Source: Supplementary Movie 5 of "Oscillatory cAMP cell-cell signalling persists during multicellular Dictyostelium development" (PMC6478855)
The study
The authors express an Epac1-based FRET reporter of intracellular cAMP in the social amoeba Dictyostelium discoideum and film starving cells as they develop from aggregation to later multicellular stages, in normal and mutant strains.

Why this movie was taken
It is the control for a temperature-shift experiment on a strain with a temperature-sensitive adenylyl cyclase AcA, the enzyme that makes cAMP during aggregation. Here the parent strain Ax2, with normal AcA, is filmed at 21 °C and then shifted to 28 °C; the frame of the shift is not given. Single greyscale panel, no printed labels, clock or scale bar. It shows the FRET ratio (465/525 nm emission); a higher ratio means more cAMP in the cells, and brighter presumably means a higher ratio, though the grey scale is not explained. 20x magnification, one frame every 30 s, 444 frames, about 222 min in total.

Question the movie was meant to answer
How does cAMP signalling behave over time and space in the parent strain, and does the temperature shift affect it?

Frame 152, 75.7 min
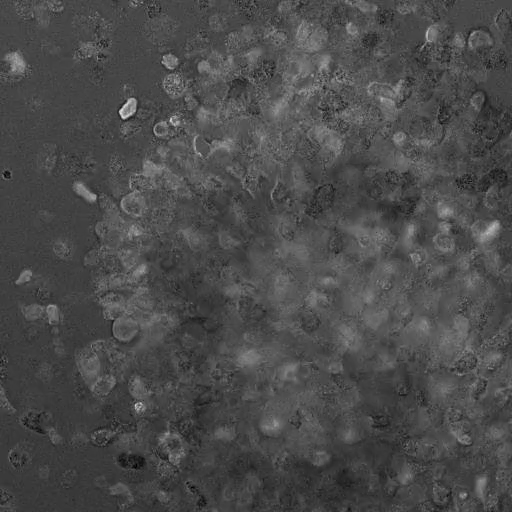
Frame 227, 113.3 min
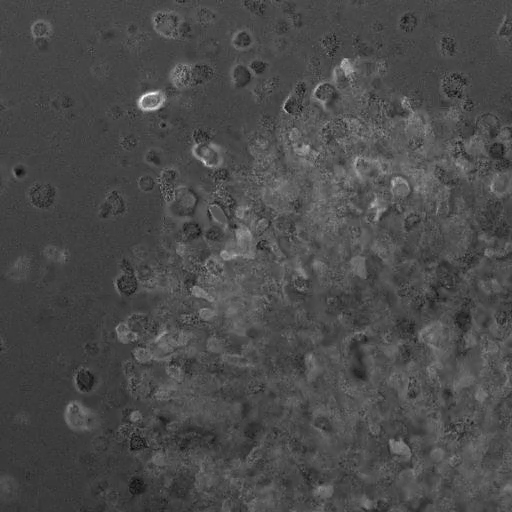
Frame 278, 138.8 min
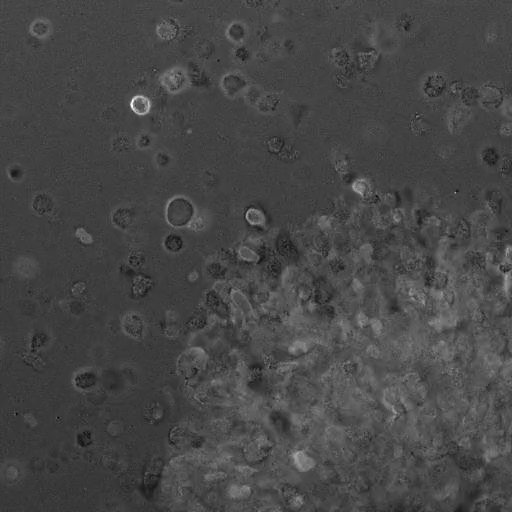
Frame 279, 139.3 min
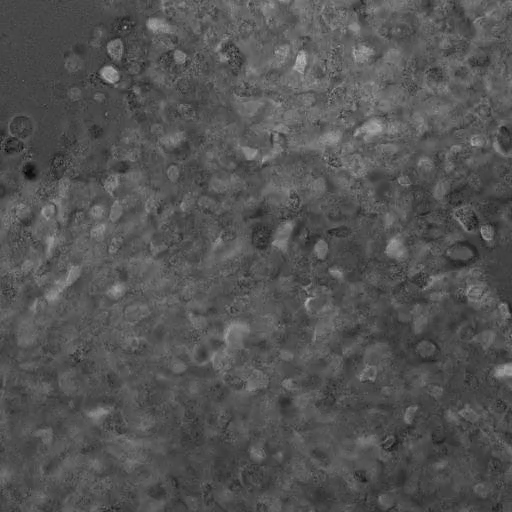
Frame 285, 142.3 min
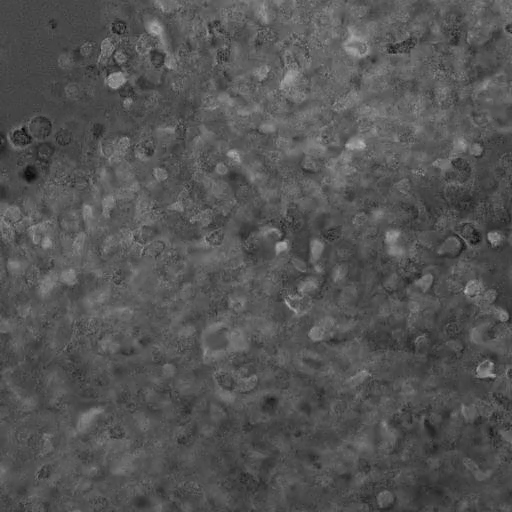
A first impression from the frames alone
The rhythm drops from about 4.5 to about 3 min inside one continuous view, in the window where the temperature-sensitive strain loses its rhythm. Earlier tracking gave 4.5 min waves at 71 to 87 min, about 3.3 min at 113 min and 3 min from 115 min on. No large view jump lies between, so hidden frames do not obviously explain the drop. The companion mutant movie reportedly fades between about 100 and 120 min. If both movies were warmed at a similar time, the parent's response to heat may be faster relay rather than no change, because synthesis, adaptation and phosphodiesterase would all run faster. Known development also shortens the period, so the shape of the drop matters: a step of a few minutes favours heat and a smooth slope favours development. The link to heat is inference.

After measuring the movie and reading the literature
Amoeba signal waves quicken steadily through a warming
In normal slime-mould cells the cAMP waves quicken from one every 4.5 minutes to about one every 3.2 minutes around the time the dish was warmed, which the paper already reports, but the quickening had begun long before and, once a small cut in the film is allowed for, shows no clear change at the warming.

The test that would decide this, Ax2 from the same batch kept at 21 °C with a temperature log, is not available. The test that could be run, step against slope, came out against a sharp heat response.

Starving Dictyostelium cells signal with waves of cAMP. In this one heated Ax2 movie the waves do quicken: 4.5 min apart at 75 min, 3.2 min at 95-100 min. Of 166 image blocks with enough waves, 144 quicken and 22 do not; all belong to one aggregate. The period then rebounds to 3.5 min, falls to 2.8 min at 165 min and lengthens to 3.7 min at 215 min.

Fig. 2d plots this movie on the same clock, with the warming arrow at about 77 min. The mutant's arrow is at about 113 min. The two movies were therefore not warmed together, and the shift is outside the 87-115 min window the first reader required. Two of the three stated refuters are met: no step, and a shift outside the window. The third could not be tested.

Taken as filed, the period seems to level off and then fall from about 76 min, just at the shift. But the film has a splice at 70.25 min where about two frames are probably missing. With two frames restored, a straight line from 56 to 97 min fits best, with no break at the shift; with none or one restored, a break near 75-76 min returns in the shorter fit. Against my reading, regressions on all individual intervals remain steeper after the shift (-0.048 against -0.020 min per min). So a modest heat effect is neither shown nor excluded.

Development suffices without it. Before warming the period had fallen from 7.4 to 6.2 min in ten minutes. At 22 °C others report 5.6 min in early aggregates, 2.5 in loose mounds and 4.7 in tight mounds, which also covers the late lengthening.

The spiral itself is seen turning around one centre in 31 of 34 frames at 73-90 min, in 0 of 28 at 90-104 min, and again in 13 of 16 at 104-112 min. The first part of the quickening therefore happens in a persisting spiral; the fastest waves come while that spiral is disturbed, so a change of geometry may add to the last part.

The paper already says that Ax2 oscillates 'at increased frequency' after the shift, and its legend gives 5 to 2.5 min in an example called representative of 14 experiments. The finding is thus in print. My estimate is development alone 55%, heat plus development 38%, heat alone 3%, geometry 4%.

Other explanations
1. Heat plus development (38%). For: the authors' legend (14 experiments), steeper interval regression after 78 min, break near 76 min if few or no frames are missing. Against: no break with 2 frames restored, the value the frame correlation favours.
2. Heat only (3%). For: 4.5/3.2 min over 7 °C would be Q10 about 1.6 (inference). Against: the fall from 7.6 to about 4.6 min preceded the arrow; period lengthens to 3.66 min by 215 min with no return to 21 °C reported.
3. Change of wave geometry as the main cause (4%). Phase winding around the centre, 5-block (80 px) loop: -1 in 10 of 10 frames at 73-78 min, 12 of 12 at 78-84, 9 of 12 at 84-90, 0 of 12 at 90-96, 0 of 16 at 96-104, 13 of 16 at 104-112, 14 of 16 (4-block loop) at 112-120. So the spiral persists while the period falls to about 3.8 min; the last part, to 3.2 min, occurs while no single rotor is detected, and the 3.5 min rebound accompanies its return. Geometry may therefore contribute to the last part and the rebound.
4. Splice as the whole cause (<1%): the drop is after it. The splice does create the 4.0 min dip at 70 min and much of the apparent break near the shift.

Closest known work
PMC6478855 (source, opened): same movie and same claim of a shorter period on warming. What this check adds: the splice, the pre-shift trend and the lack of a secure break.
PMC6345914 (passages opened), nearest independent result: at 22 °C, cAMP period 5.62 min in early aggregation, 2.47 in loose mounds, 4.70 in tight mounds; same fall and later lengthening, different reporter, no heating.
PMC10027319 (passages opened): spiral tip rotation goes from 5.5 to 3.5 min during aggregation; same quickening of a rotating wave, no temperature shift. Its fall is described as steady over about 1.5 h, slower than here.
PMC4938087 and PMC11961495: openings seen in search only. Nothing new in kind is left.

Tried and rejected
My first reading, that the ramp starts at 78.5 min right after the arrow, withdrawn: it depended on intervals crossing the splice. My claim of an equal pre-shift slope of -0.078 over 54-70 min, withdrawn: with 2 frames restored that regression is -0.030. My claim that the rotor lasts to 95 min, withdrawn: detecting any -1 point succeeds in 28 of 28 frames at 90-104 min, but net winding is lost in all 28. Step model: rejected in every fit. Restored-frame number: 0, 1, 2 and 3 tried; choosing 2 rests on frame correlation and smoothness, so it is not certain. Mutant Movie 4 before its arrow: spectrum 4.69 (90 min) to 3.94 (110 min, window overlaps the shift), peak intervals 5.0 to 4.5. Movie 8: irregular intervals, right aggregate goes back up to 5.5 min at 60-70 min. Movie 2: 2.59 min at 50, 1.89 at 85, 2.2-2.3 after 95 min, not monotonic. Five literature searches found no measured Q10 for the wave period.

